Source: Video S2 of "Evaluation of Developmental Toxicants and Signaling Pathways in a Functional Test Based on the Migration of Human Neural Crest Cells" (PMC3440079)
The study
The authors make neural crest (NC) cells from human embryonic stem cells, scratch a confluent layer with a 20-µL pipette tip to create a cell-free gap, and test how chemicals and inhibitors of signalling pathways act on the movement of cells into that gap over 48 h.

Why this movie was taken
It is the treated member of a pair; Video S1 shows untreated NC cells. Here the NC cells are exposed to semaphorin 3A (Sema3A, 100 ng/mL), a signalling ligand. Imaging began right after scratching and covered 48 h of real time, stated to play in 2 min 45 s. Single panel, 320 by 240 pixels, grey unlabelled image without a fluorescent marker; the exact optics are not given in the text available. About 387 of the 1159 frames are distinct; the frame interval is not stated. The frames shown carry no clock or scale bar.

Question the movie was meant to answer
How do NC cells behave beside and within a scratch during 48 h in the presence of Sema3A?

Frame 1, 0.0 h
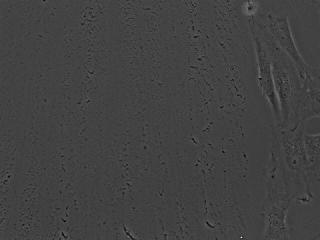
These are human neural crest cells, made from embryonic stem cells, at the border of a fresh scratch. In the embryo, neural crest cells leave the neural tube and migrate as mesenchymal cells, pushing out Rac- and actin-driven lamellipodia, gripping matrix through integrins and pulling up the rear by myosin contraction. Contact with neighbours inhibits protrusion, so removing them on one side normally frees border cells to polarise into the space. Sema3A tests that response: in other work it binds neuropilin-1 with plexin-A co-receptors, weakens integrin adhesion and collapses protrusions, helping keep crest cells out of certain embryonic territories. Here it is presumably present throughout the medium, so it should act less as a directional cue than as a general brake on spreading and motility.

At the start, invasion has not begun. Long, spindle-shaped and flattened cells occupy only one side, several lying roughly along the wound edge, and none has a clear broad lamella reaching into the gap. The border population is loose, with bare patches between cells. One rounded cell at the edge may be injured, poorly attached or dividing. The gap holds only specks and streaks, probably scratch residue, and its opposite border is not visible.

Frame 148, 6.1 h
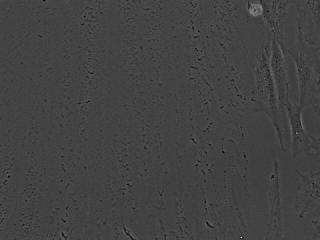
The neural crest cells are motile and dividing in Sema3A, but so far they move mostly along the border rather than across it. Edge cells stretch into long, overlapping spindles parallel to the wound and slide past one another, perhaps guided by neighbours or scratch-aligned matrix. The lowest edge cell raises dark-tipped probes toward the gap from 1.4 h, all lost by 3 h, and cells there rearrange, leaving a wider bare patch with one thin spindle.

Two border cells divide. One retracts into a teardrop at 3.7 h, becomes a sphere with a dark bar, almost certainly the metaphase plate, and is two rounded daughters by 4.0 h. The granular central cell follows at 5.4–5.6 h. Both pairs flatten at once. Each division takes about six frames, as in the untreated movie, where a frame is about five minutes, so it probably lasts about 30 minutes and the labels run at about half real time.

The upper edge cell ruffles at 4.0 h. A thin lamella, probably Rac-driven, reaches the nearest specks at 4.7–5.2 h and withdraws, and another margin spreads there from 5.8 h. Sema3A therefore does not abolish protrusion. The rounded cell at the edge has stayed round throughout, which favours poor attachment or injury over division.

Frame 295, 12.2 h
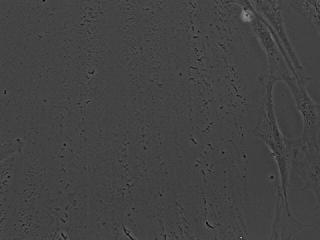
The neural crest cells keep migrating, and one border cell builds the best-anchored front so far, yet it ends by extending along the wound. A pointed margin faces the gap until about 7.4 h, and a dark-tipped process reaches the specks near 8.4 h, but by 9.1 h the cell is a spindle. From 10.1 h it raises a dark, probably upfolded tip farther into the gap. By 10.6 h the tip has flattened into a lamella with a concave lower margin, which suggests tension between two adhesions. The granular body slides down behind it, drawing the rear into a narrow stalk. The front thins to a faint margin by about 11.5 h and a wound-aligned extension takes over. Sema3A could weaken a gap-facing adhesion, but neighbours or aligned matrix could also bias the cell.

The neighbour behind extends a process to meet this cell at about 10.7 h, framing an oval bare space that persists to 12.2 h. A granular lower cell broadens, then slides down out of view, so the border thins through dispersal.

A small dark tip enters from the far side of the gap from 11.5 h, probably the first cell from the opposite border.

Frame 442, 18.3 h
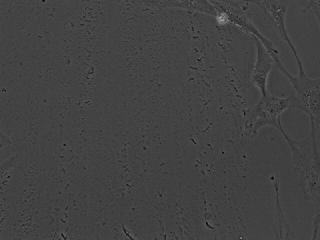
The neural crest cells now invade the gap, but unevenly and reversibly. The cell suspected on the opposite border is confirmed: a ruffling tip leads a tapered process far into the space by 13.7 h, and its body comes into view behind it at about 14–16 h. The tip hardly advances after that. The body slips back, the process thins, and between 17.7 and 18.0 h it snaps out of view, as expected when a front adhesion releases a process under tension. Sema3A could favour such release, although unguided crest cells also probe and retract.

On the near border, the edge cell moves back up, raises a brief dark ruffle at 13.3 h, then lengthens and flattens. This cell divides at about 18 h: it shortens at 17.8 h, rounds into a teardrop and then a sphere with a dark bar, and is two touching spheres by 18.1 h, with a thin retraction fibre left below. By 18.2 h both daughters have respread, still linked, the lower one reaching to the nearest specks. Division thus places fresh protrusions at the edge.

Between 17 and 18 h, an upper cell extends a thin process well into the gap, the farthest reach from this border so far. The still-round cell shifts with it, probably carried passively.

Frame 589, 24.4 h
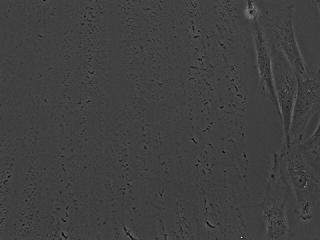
The neural crest cells hold a modest, slanting foothold in the gap until 23.9 h; the apparent retreat at 24 h is the recording starting again from its first frame, not contraction. Every cell returns at once to its opening place. The first pass therefore ends with the gap mostly open, and if that pass is the whole 48 h assay, real time is about twice the labels.

Before the restart, the two daughters stay linked. The lower one spreads an arched margin and an arm toward the specks from 18.6 h, keeps the reach until about 21 h and is drawn up by 21.5 h. It and its neighbours then overlap in parallel spindles, closing the bare spaces. The arched margins suggest actomyosin tension between adhesions, and their loss could reflect weak grip under Sema3A or traction from neighbours. The upper end of this stream, with the round cell beside it, lies farther into the gap than at the start. A small dark ruffle on the outer spindle from about 22.7 h does not become a lamella.

On the opposite border, a curved margin along the wound lasts from 19.0 to 21.4 h. Another cell higher up then enters, and its broad, arched margin is still spreading at 23.9 h.

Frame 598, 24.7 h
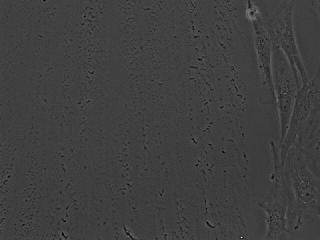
The neural crest cells are not reorganising after a retreat here: since the restart the recording replays its opening, and these frames show the cells as they were at about 0.4–0.8 h. They give a closer look at the border soon after scratching. The broad lower cell's granular body, with its dark nuclear spot, glides steadily down, probably moved by actomyosin or microtubule motors, in a direction that does not close the wound.

Beside it, a thin process on the gap-facing side lengthens upward along the border, and the lowest edge cell draws out a short, pointed corner toward the gap. Cell bodies and protrusions are therefore already active in Sema3A soon after wounding, mostly along the wound. Being a replay, this adds no second observation.

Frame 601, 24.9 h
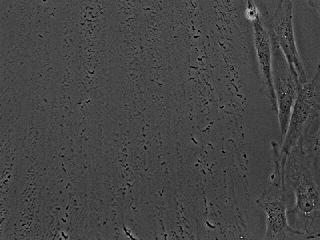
The neural crest cells show nothing new in these minutes, which replay about 0.8–0.9 h, within the first hours after scratching. The broad lower cell's nuclear region has moved farther down along the wound and slows, while its margin facing the lowest edge cell stands out as a concave arc beside a rounded bare space. Such arcs commonly form where actomyosin tension pulls a margin inward between anchored points, so the two cells are probably parting while still gripping matrix or each other.

One frame is much sharper than its neighbours, so thin edges that seem to appear may only be easier to see. The upper spindles and round cell hold position, and nothing spreads into the gap.

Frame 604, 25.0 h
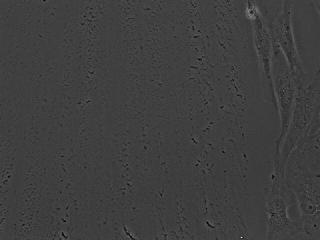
The neural crest cells adjust contacts within the border without entering the gap, in frames that replay about 0.9–1.0 h. The thin process that had lengthened upward on the gap-facing side loses its separate tip as the central spindle's tapered end bends into the same path. The process has probably withdrawn or come to lie against its neighbour, and an unlabelled image cannot tell an adhesive junction from overlap.

The two lower cells remain separated by a bare space, consistent with slow parting under tension. The lowest cell's small gap-facing corner is hard to see as contrast falls back, so this does not establish retraction or a Sema3A-driven collapse. The upper spindles and round cell hold position.

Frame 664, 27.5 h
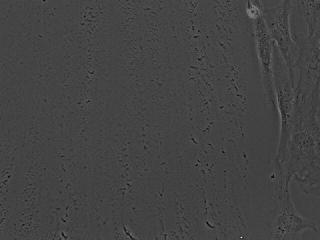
The neural crest cells' first probes into the gap are shown again here, since these frames replay about 1.0–3.5 h. From 25.4 h the lowest edge cell raises a process toward the gap, drawn out as a thin, dark-tipped arm by 25.8 h. That arm is lost by 26.0 h, lower ruffled probing follows, and by 27.1 h none remains. Small ruffles beside the central spindle are equally brief. Actin assembly at the edge evidently works. What fails is probably stable adhesion, as Sema3A could cause, though unguided probing could look similar.

The lowest cell then draws away from the gap into a tapering shape, suggesting tension between its remaining anchors. The broad cell beside it slides out of view, while the central granular body glides down the border. Movement along the wound thus outlasts protrusion across it. As a replay, this is not a second burst of activity.

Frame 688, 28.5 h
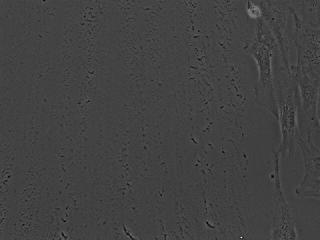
One neural crest cell inside the border divides, showing that Sema3A does not stop these cells from completing mitosis. This is the division of about 3.7–4.1 h replayed, not another one. The flat, granular cell retracts into a teardrop at 27.7 h, is a sphere with a dark central bar, almost certainly the metaphase plate, by 27.8 h, and has split into two touching, rounded daughters by 27.9 h. By 28.0 h both have flattened into low, ruffled margins. Rounding reflects released adhesions, a stiffening actomyosin cortex and rising internal pressure. The thin strand left above is probably a retraction fibre.

Meanwhile the upper border cell ruffles at 27.9 h and spreads into a broad, gap-facing corner that still holds at 28.5 h, while a thin lamella begins to reach toward the specks. Protrusion is active, with only slight, local gain.

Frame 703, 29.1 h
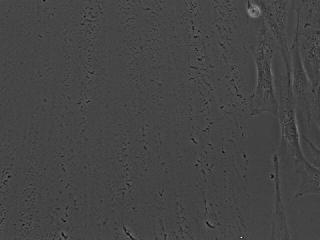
The upper border neural crest cell shifts its protrusive activity from its side to its lower end, in frames that replay about 4.5–5.1 h. The broad corner present at 28.5 h shrinks, while a thin lamella spreads along the wound and slightly into the gap. It reaches the nearest specks by about 28.7 h and still holds at 29.1 h, its rim arched between two likely anchor points, and the granular body lengthens down behind it. This front has probably gripped well enough to direct movement, so Sema3A does not prevent a protrusion from lasting about half an hour on the labels, probably nearer an hour in real time.

The central granular cell slides down and parts from the spindle below, leaving that cell's pointed tip free. Migration here rearranges neighbours but closes little of the wound.

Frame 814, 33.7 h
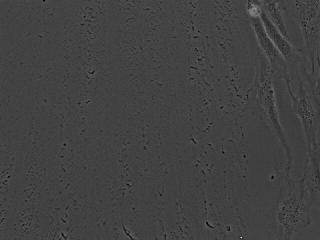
A second neural crest cell divides in the border, then its neighbours exchange places and probe the gap with almost no gain. These frames replay about 5.1–9.7 h. The central granular cell shortens and rounds at 29.3–29.4 h, is two touching daughters by 29.6 h and two elongated cells by 29.7 h. The arched lamella beside it is lost around the same time, perhaps because the rounding cell let go of shared contacts, but another thin margin reaches the same specks by 29.8 h and a broader one follows at 30.6 h.

A dark-tipped process touches the specks near 32.4 h and is lost by 32.9 h, leaving a long spindle along the wound. Actin builds fronts repeatedly; weak adhesion under Sema3A could explain their loss, as could pull from neighbours.

Higher up, cells draw into slanting, parallel spindles converging on the round cell. Lower down, the thin spindle fades and a flat, granular cell takes its place, partly refilling the thinned border.

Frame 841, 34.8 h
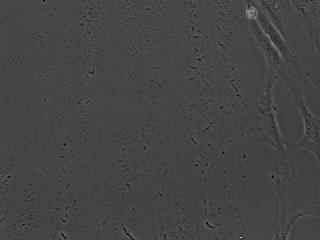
The middle border neural crest cell converts from a spindle along the wound into a spread, gap-facing cell, and its body follows the front. These frames replay about 9.7–10.8 h. A small ruffle on its free side grows into a process by 34.1 h, and its dark, probably upfolded tip reaches farther into the gap by 34.4 h. By 34.7 h the tip has flattened into a thin lamella whose concave lower margin suggests tension between two adhesions. The granular body slides down behind it, stretching the rear into a narrow stalk. The front holds through 34.8 h, so Sema3A does not prevent anchorage here.

The neighbour behind broadens and sends a dark-tipped process that appears to meet this cell's lower end, framing an oval bare space. The lower granular cell slides down and away from the gap. This is a second look at one front, not a second success.

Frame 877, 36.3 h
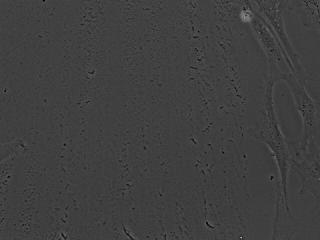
The middle border neural crest cell turns from its gap-facing front to an extension along the wound, so its anchorage yields little invasion. These frames replay about 10.8–12.3 h. The front thins to a faint margin between 35 and 36 h, while a second process pushes down the border and ruffles at its tip. The granular body follows it, and the rear stays stretched as a narrow stalk. Two fronts probably compete for actin and traction, with the wound-aligned one gaining. Sema3A could weaken the other, but neighbours or aligned matrix could also bias the choice.

The neighbour behind keeps contact around the oval space. The lowest cell leaves view, with only a thin strand remaining. Across the gap, a process enters from the opposite border by 36.3 h; this is its one first entry shown again, not resumed probing.

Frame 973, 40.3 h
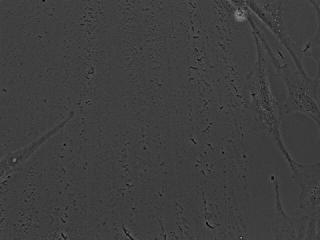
The opposite-border neural crest cell makes the movie's clearest invasion, in frames that replay about 12.3–16.3 h; it is the same reach seen in the first pass, not an exception to it. Its process pushes into the gap until about 37.7 h, then holds with little further advance. The cell body comes into view behind it, with a brief ruffle on its side at 38.3 h, but by 40.3 h it has slipped back and the process is thinner. Adhesion at the front lasts for hours without clearly drawing the rear forward. Sema3A therefore does not block invasion in every cell, though a firm front here still gives little net movement.

The middle border cell's body moves back up, and its gap-facing edge ruffles at the specks at 37.3 h. By 38.3 h the cell stretches up toward the round cell, and its lower end later shortens. A small dark ruffle on the gap side from 39.6 h suggests renewed probing.

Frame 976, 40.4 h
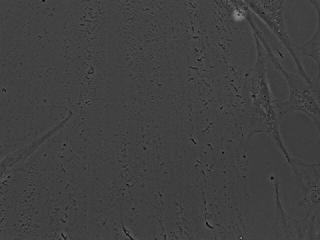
The middle border neural crest cell shows a thin, gap-facing lamella within minutes, in frames that replay about 16.3 h. Its granular body narrows beside a small ruffle that stays in place, and by 40.4 h a concave margin runs from the cell's lower side toward the nearest specks. Such an arc suggests membrane under actomyosin tension between two adhesions, with Rac-driven actin assembly probably having spread the sheet. Because the edge is distinct only at the end, the lamella may have been present earlier but too thin to see.

The opposite-border process largely holds, while its cell body is faint, so nothing shows it being pulled forward. These few minutes are too short to attribute any of this to Sema3A.

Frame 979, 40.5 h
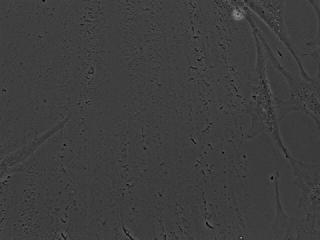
The middle border neural crest cell does not clearly consolidate its lamella, in frames that replay about 16.4 h. The concave margin seen at 40.4 h becomes a faint line by 40.5 h, still ending near the specks, while the granular body narrows and aligns with the wound. The sheet may be thinning or losing tension as an adhesion slips, as Sema3A could promote, but fine edges lose contrast generally, so fading alone does not establish collapse. The lower tail stays stretched along the wound, so the cell still has a wound-aligned anchor.

Across the gap, the opposite-border shaft remains extended while its slender tip is hard to see. The spindles converging on the round cell hold position, and these minutes bring no net invasion.

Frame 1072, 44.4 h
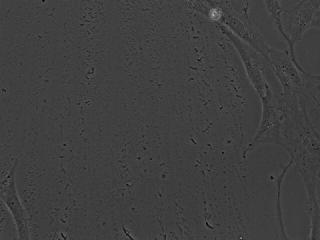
The middle border neural crest cell divides and its daughters help fill the near border, while the opposite-border invader loses its reach. These frames replay about 16.4–20.3 h. The border cell bunches upward by 41.8 h, rounds at 42.0 h into a teardrop with a dark bar, and is two touching spheres by 42.2 h, its old tail left as a thin retraction fibre. By 42.4 h two connected bodies have respread in its place, so they are its daughters. The lower one points a dark-tipped arm at the gap, and an arched margin holds beside it through 44.4 h; the upper one's corner at 43.8 h is gone by then.

Over the same minutes as the rounding, the opposite process, thinned by 41.8 h, is pulled out of view, as if a front adhesion gave way under tension. A margin lying along the wound later appears lower on that border.

Spreading cells close the oval bare space. Above, a process reaches gapward past the round cell from about 41.8 h, and the round cell follows. Sema3A is thus compatible with division and modest local advance.

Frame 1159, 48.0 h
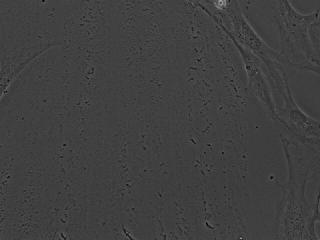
The neural crest cells end the recording still motile, with the near border leaning modestly into a mostly open gap. These frames replay about 20.3–23.9 h, so this is the same end state shown a second time. The lower daughter's arched arm holds at 45.0 h and is lost by 45.6 h, as its body is drawn up into a spindle. By 48.0 h the border is a slanting stream of overlapping cells with a bare space behind it, so contraction and neighbour sliding outlast gapward protrusion. A small dark ruffle on the outer spindle from 46.8 h does not become a lamella. The round cell drops back briefly near 45 h, then moves up with the stream and ends farther gapward than at the start, still apparently carried.

Lower down, broad, thin cells replace the slender process. The lower opposite cell leaves view, but another higher up spreads a curved margin from about 46 h that still holds at 48.0 h.

Motility and division thus continue in Sema3A. Short-lived fronts fit weakened adhesion or Rac activity, but neither is reported by this unlabelled movie.

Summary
Neural crest cells migrate by cycling actin-driven protrusion, integrin grip and myosin contraction. In other work Sema3A is a migration inhibitor for them, lowering Rac1 activity and collapsing protrusions (PMC8714065), while its effect on adhesion differs between cell types (PMC5274681). The movie shows one recording twice: at 24.0 h it restarts, and everything after replays the first pass. One pass has as many frames as the 48 h untreated movie, and mitosis takes a similar number of frames in both, so one pass is probably the full 48 h and real time is about twice the labels. In that single pass, loose border cells stretched and slid along the wound. Lamellae reached the nearest specks at 4.7–5.2 h and again from 5.8 h without lasting. A middle border cell held a gap-facing front from 10.1 to about 11.5 h, then extended along the wound. An opposite-border cell reached far in by 13.7 h and snapped back at 17.7–18.0 h. Cells divided at 3.7–4.1, 5.4–5.7 and about 18 h. At 23.9 h the upper stream leaned farther into the gap than at the start, but the gap was mostly open. No retreat occurred at 24 h.

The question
The movie answers the descriptive question. In Sema3A, the cells beside the scratch stay spread, motile and able to divide, but mostly slide along the border, exchange neighbours and send out protrusions that usually retract. Comparing 0.0 and 23.9 h, the start and end of the single pass, shows modest upper-border advance and a mostly empty gap; 13.7 h shows that an individual cell can invade. In the untreated Video S1, also one field, cells reach into the gap within 6 h, span it by about 24 h and nearly fill it by 48 h. Poor closure here is therefore consistent with inhibition by Sema3A. It does not prove it: the untreated border starts denser, there is one field each, and receptor activity is not imaged. The second half is not a replicate.

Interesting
1. A well-spread gap-facing front gave way to extension along the wound (10–12 h). Sema3A might shorten adhesion lifetime or lower Rac activity, or scratch-aligned matrix might guide cells. I am confident of the event, not the cause. Imaging paxillin and a Rac reporter with and without Sema3A or neuropilin-1 blockade, on aligned and uniform matrix, would separate these.

2. A cell that stayed round throughout moved gapward with the spindles touching it by 18 h and remained farther gapward at the end of the pass. It is probably carried passively, which would reveal traction between cells. I am fairly confident. A viability dye, cadherin labelling and laser-cutting its contacts would test this.

3. Three border cells completed mitosis, each rounding and splitting over about six to eight frames, probably 30–40 minutes, much as untreated cells do. Daughters respread at once, and after the 18 h division one sent an arm into the gap. Sema3A may thus restrain migration while leaving mitosis intact. I am confident of the divisions, but three cannot give a rate. A histone reporter in several wounds, plus a proliferation blocker, would measure how much division contributes to closure.

